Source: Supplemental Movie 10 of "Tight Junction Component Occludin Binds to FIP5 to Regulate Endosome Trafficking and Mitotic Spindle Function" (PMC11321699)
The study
The authors ask what the tight junction protein Occludin (gene Ocln) does in mouse mammary epithelial cells, including during cell division. They also study FIP5, an adaptor of the small GTPase RAB11, which is associated with recycling endosomes.

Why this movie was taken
It is part of a comparison of FIP5 in dividing HC11 cells (a mouse mammary epithelial line) with and without Ocln. Left panel: control; right panel: Ocln-/- (CRISPR knockout). White is H2B-eGFP, marking chromosomes. Red is most probably mCherry-FIP5, delivered by lentivirus; the frames do not name the red marker, and other movies in the paper use a tubulin dye, so this is inferred from the movie number and text. Centrosomes have no marker of their own in this experiment. The printed clock runs from 00:00:00 to 00:36:00, read as h:min:s, with about 3 min between distinct images. No scale bar is visible in the frames seen.

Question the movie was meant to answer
Where is the FIP5 signal as a cell goes through mitosis, how does it change over time, and does this differ between control and Ocln-/- cells?

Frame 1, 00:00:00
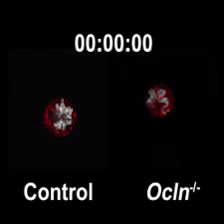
Both mammary epithelial cells have entered mitosis and are probably in prometaphase. H2B-eGFP shows condensed, separately visible chromosome arms, a partial rosette around a clearer centre in the control and a looser, open arc in the Ocln-/- cell, with neither yet packed into a tight metaphase plate. Such rosettes are typical of chromosomes gathering around a forming spindle, here seen partly end-on, although the spindle itself is unlabelled.

The second marker is most probably mCherry-FIP5, an adaptor that binds RAB11 on recycling endosomes and connects them to transport machinery such as SNX18 and kinesin-2 (PMC4976216). In interphase these endosomes return cargo to the surface; in other dividing cells, RAB11 endosomes move along microtubules to the spindle poles and contribute to spindle organisation, and later the related adaptor FIP3 enters the furrow and midbody (PMC3310825). Occludin is best known at tight junctions, so the experiment asks whether losing it changes where FIP5 goes during division.

At this point FIP5 in the control lies mainly in the cytoplasm around the chromosomes, in uneven patches toward the cell edge. In the Ocln-/- cell it is more diffuse, with a few small brighter foci, one among the chromosome arms and one near the cortex on the open side of the arc. Either could be endosomes near a pole, but without a centrosome marker this is a guess, and the two cells may differ in stage and orientation.

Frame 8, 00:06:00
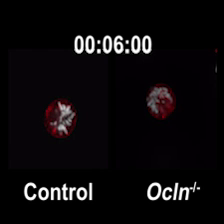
Both cells are still in prometaphase, probably with kinetochore microtubules pulling and pushing chromosomes around a spindle that has not yet aligned them. In the control, the rosette opens on one side by 3 min, and by 6 min most chromosomes form a fan with arms pointing toward one cell edge, while a small group lies apart on the open side. Such arms-outward fans often reflect centromeres drawn toward a pole while polar ejection forces push the arms away, though spindle tilt could give the same view.

The Ocln-/- chromosomes now form a fuller crescent with a few small pieces inside it, probably chromosomes not yet gathered or arms crossing the focal plane. This panel looks identical at 0 and 3 min, so its pace cannot be compared.

FIP5 in the control stays in patches near the cortex opposite the fan, sparing the zone beside the chromosomes. In Ocln-/-, it fills the crescent's open side more diffusely. The focus among the arms has become less distinct, but the one near the cortex on the open side persists, about twice as bright as its surroundings. It is probably a small endosome cluster; nothing here shows whether it marks a pole.

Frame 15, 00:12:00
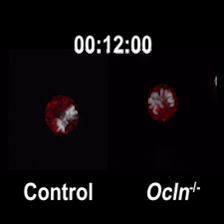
The control cell has drawn its chromosomes into a nearly aligned plate, so it is probably in late prometaphase or early metaphase. The small group lying apart is no longer separate by 9 min, when H2B-eGFP shows two compact clusters; by 12 min these form a bar with a narrow waist. A ring of chromosomes around the spindle, cut side-on, would give this shape. Its long axis turns by only about 10 degrees between 9 and 12 min, so any spindle rotation in this plane is slight.

The Ocln-/- chromosomes become a clearer horseshoe with arms pointing outward, still open on one side. This could be slower alignment, or a ring seen nearly end-on, so the view alone does not show a delay.

FIP5 in the control breaks from a few large patches into many grains, most on the roomier side of the plate, sparing a zone beside the waist where spindle microtubules may exclude endosomes. In Ocln-/-, it remains mostly diffuse, with small spots toward the cortex, including the one on the open side of the horseshoe, which has stayed in place. A lone spot at the cortex is not a convincing polar gathering, and the control shows none.

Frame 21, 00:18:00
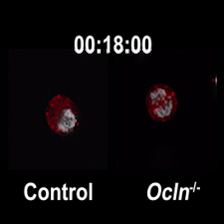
The control cell's chromosomes turn from an edge-on bar into an off-centre mass, most likely because the spindle tilts and presents its plate more face-on. H2B-eGFP shows a plate curving along one cell edge at 15 min, then a rounded, mottled mass there at 18 min. Anaphase with the sister set out of focus is possible, but no second set is visible.

In Ocln-/-, the horseshoe becomes two groups at 15 min; by 18 min two crescents face each other along a steeply turned axis, with small pieces between them. This could be early anaphase with lagging chromosomes, or an unaligned ring viewed obliquely, so a segregation error is not established.

FIP5 in the control becomes finer and more even through the roomier cytoplasm, and the spared zone shrinks. In Ocln-/-, FIP5 lies around and between the crescents, with a new bright spot near the side cortex at 15 and 18 min, probably an endosome cluster. The older cortical spot, on what was the horseshoe's open side, remains and is fainter by 18 min. Without a centrosome marker, neither can be assigned to a pole.

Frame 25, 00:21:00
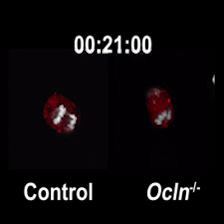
Both cells are now in anaphase: cohesin has presumably been cleaved, and the spindle is pulling sister chromatids apart. In the control, H2B-eGFP resolves into two roughly parallel bars, one central and one near the cell edge, with arms trailing between them. A faint strand at one side could be a late-separating arm or a bridge. Because the spindle sits off centre, the central set has about twice as much cytoplasm on its side in this plane.

The Ocln-/- sets lie nearly twice as far apart, near opposite ends of a lengthened cell, as expected when spindle elongation follows chromatid separation. This supports early anaphase at 18 min, and gives no sign of delayed onset relative to the control. One set is dim, probably out of focus, and a small piece near it may be a lagging chromosome.

FIP5 in the control is strongest in cytoplasm behind the central set and weaker between the sets. In Ocln-/-, it fills the space between them. Its brightest spot sits on the side cortex, not behind either set, which argues against a spindle pole. A smaller spot, probably the older cortical one, now lies behind the in-focus set, where a pole would be expected; it could be a few endosomes near that pole or simply at the cortex.

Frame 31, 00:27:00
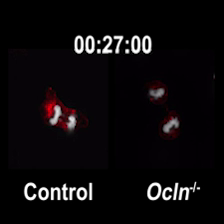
The Ocln-/- cell goes through cytokinesis ahead of the control: presumably an actomyosin ring pinches it into a dumbbell by 24 min, and by 27 min two round daughters remain joined by a faint, thin bridge. H2B-eGFP is compact in both daughters, and the possible lagging piece is no longer visible, so it probably rejoined or left focus.

The control is in later anaphase at 24 min, with two compact bars and no strand across the gap, favouring a late-separating arm over a lasting bridge. Its sets move only slightly farther apart and at 27 min are still about half as far apart as those in Ocln-/-, so its spindle elongates less or is tilted. By 27 min the cell becomes irregular and indented between the sets, with a bleb-like bulge at one end, probably early furrowing with cortical contraction.

FIP5 in the control now gathers behind one chromosome set, where a spindle pole is expected, at about twice its earlier peak brightness, with smaller patches between the sets. This fits recycling endosomes collecting near a centrosome, as FIP3 does in HeLa cells from anaphase onward (PMC8933627), though none is marked here. Ocln-/- daughters show only faint rims and small spots, some facing the bridge. Their in-plane FIP5 falls to about a third of its 21 min level while H2B-eGFP does not fall, so whole-cell dimming, from focus or redistribution, confounds this comparison.

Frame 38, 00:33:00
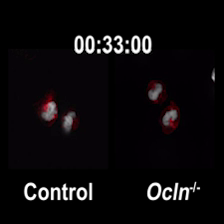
The control cell completes furrow ingression by 30 min, separating into two daughters, and both pairs now appear to be in telophase. Between 30 and 33 min, H2B-eGFP becomes broader, paler and mottled, most clearly in one control daughter, as chromatin decondenses and nuclear envelopes presumably re-form; some widening could be nuclear rotation. No continuous bridge is visible in either pair, but abscission usually takes longer, so a thin bridge may lie out of focus. The Ocln-/- daughters, well apart at 30 min, come about a fifth closer by 33 min, perhaps as they respread.

FIP5 in that control daughter stays clustered beside the nucleus, away from its sister, strong at 30 min and roughly 40% dimmer at its peak at 33 min, and a small spot appears on the sister-facing side. The other daughter has about a third as much at 30 min although its chromatin is about as bright, so loss of focus alone does not readily explain it; one plane cannot show the total inherited.

In Ocln-/-, a FIP5 spot marks the sister-facing tip of one daughter at 30 min, possibly endosomes near the bridge. By 33 min a bright cluster fills its nuclear notch on the opposite side, where a centrosome probably sits. Thus the weak FIP5 gathering at 27 min was not lasting in this daughter; its sister shows only a faint patch on its own far side.

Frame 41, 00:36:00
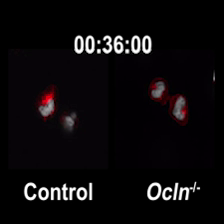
Both pairs are in late telophase, with recycling endosomes probably gathering around each daughter's centrosome as interphase microtubule arrays re-form. In the in-focus control daughter, the FIP5 cap over the nuclear indentation on the far side from its sister brightens again to about its 27 to 30 min level, so the dip at 33 min was brief and probably a change of focus; the small sister-facing spot is gone. The other control daughter dims in both markers, probably leaving focus, so its FIP5 content cannot be judged; the paler chromatin lobe beside its nucleus could be a nuclear fold or a micronucleus.

In Ocln-/-, both daughters now hold a FIP5 cluster beside or within a nuclear notch facing away from the sister. One daughter lengthens and swings around its sister by about 20 degrees without coming closer; its notch and cluster turn with it and still face away, as expected if the cell turns as a unit. Faint FIP5-bearing extensions nearly meet between the daughters, consistent with a persisting bridge.

So Ocln loss does not prevent late FIP5 clustering here, but the clusters are smaller and dimmer: they peak at roughly 2.5 to 3 times their own cytoplasm, against nearly 6 times in the control daughter. One cell per condition, with unknown expression levels, cannot establish the cause.

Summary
Each mammary epithelial cell pulls its sister chromatids apart and divides, while FIP5, presumably on recycling endosomes, goes from dispersed to clustered. At 0 min H2B-eGFP shows both cells in prometaphase, with FIP5 spread through the cytoplasm. By 12 min the control forms a nearly aligned plate and its FIP5 breaks into grains, while the Ocln-/- chromosomes remain a horseshoe, perhaps seen end-on. Both are in anaphase at 21 min. The Ocln-/- cell has rounded daughters joined by a thin bridge at 27 min; the control is then furrowing and separates by 30 min. FIP5 gathers behind one control chromosome set at 27 min, already about as bright as the cap beside that daughter's nucleus at 36 min. Ocln-/- daughters show compact clusters later, one at 33 min and both by 36 min. The control gathering starts while the furrow is only beginning, too early to need interphase microtubule regrowth. In HeLa cells the related adaptor FIP3 moves from cytosol onto membranes over the centrosome as anaphase begins, and the shift onto membranes by telophase accompanies its dephosphorylation (PMC3310825); a similar switch plus transport along astral microtubules is a plausible guess here. Neither microtubules nor centrosomes are labelled.

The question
The movie answers this partly. FIP5 is mostly dispersed in both cells from prometaphase into anaphase (0, 12 and 21 min). The only candidate for an early polar focus is a small cortical spot in Ocln-/-, which persists from 0 min, with a probable match behind one chromosome set at 21 min; without a centrosome marker it is not convincing. FIP5 then gathers beside the chromosomes, on the side away from the sister: in the control from 27 min, and in Ocln-/- from 33 min in one daughter and 36 min in both. Both cells are in anaphase by 21 min and Ocln-/- enters cytokinesis first, so an earlier stage does not explain its late clustering. Its clusters are also weaker relative to their own cytoplasm, at about 2.5 to 3 times against nearly 6 times in the control at 36 min. However, in-plane FIP5 in the whole Ocln-/- cell is unusually low at 27 min, so the delay could be partly one of sampling. Occludin loss therefore accompanies later, weaker clustering but does not abolish it. One cell per condition, changing focus, unknown expression and no centrosome marker prevent a firm conclusion.

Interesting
1. FIP5 clusters sit beside or in nuclear indentations, and in one Ocln-/- daughter notch and cluster turn together as the cell swings around its sister between 33 and 36 min. The pole may shape the re-forming nucleus: when Aurora A is inhibited in other cells, chromosome sets bend around poles where NuMA accumulates (PMC12669695). Alternatively the endosomes simply occupy a notch left by the curved anaphase plate. The association is clear, the cause a guess. Label pericentrin and lamin, and depolymerise microtubules at telophase.

2. The control daughters hold about a threefold different amount of in-plane FIP5 at 30 min, when their chromatin is similarly bright. A similar imbalance lies across the off-centre chromosome sets at 24 min, so an eccentric spindle could give one daughter more cytoplasm and endosomes. In HeLa cells the older centrosome also gathers more RAB11 endosome area than the younger (PMC8933627). By 36 min the dim daughter has lost H2B-eGFP too, so that larger difference is probably focus, and an Ocln-/- imbalance of similar size at 30 min largely evens out by 36 min. Confidence is low. Measure whole-volume FIP5 in many sister pairs.

3. The control cell becomes irregular and blebs at 27 min, whereas the Ocln-/- daughters are round, well separated and on a thin bridge. Occludin could influence cortical tension or adhesion during cytokinesis, or the cells may simply differ. Confidence is low. Image myosin II and membrane in many cells, with Ocln re-expression.

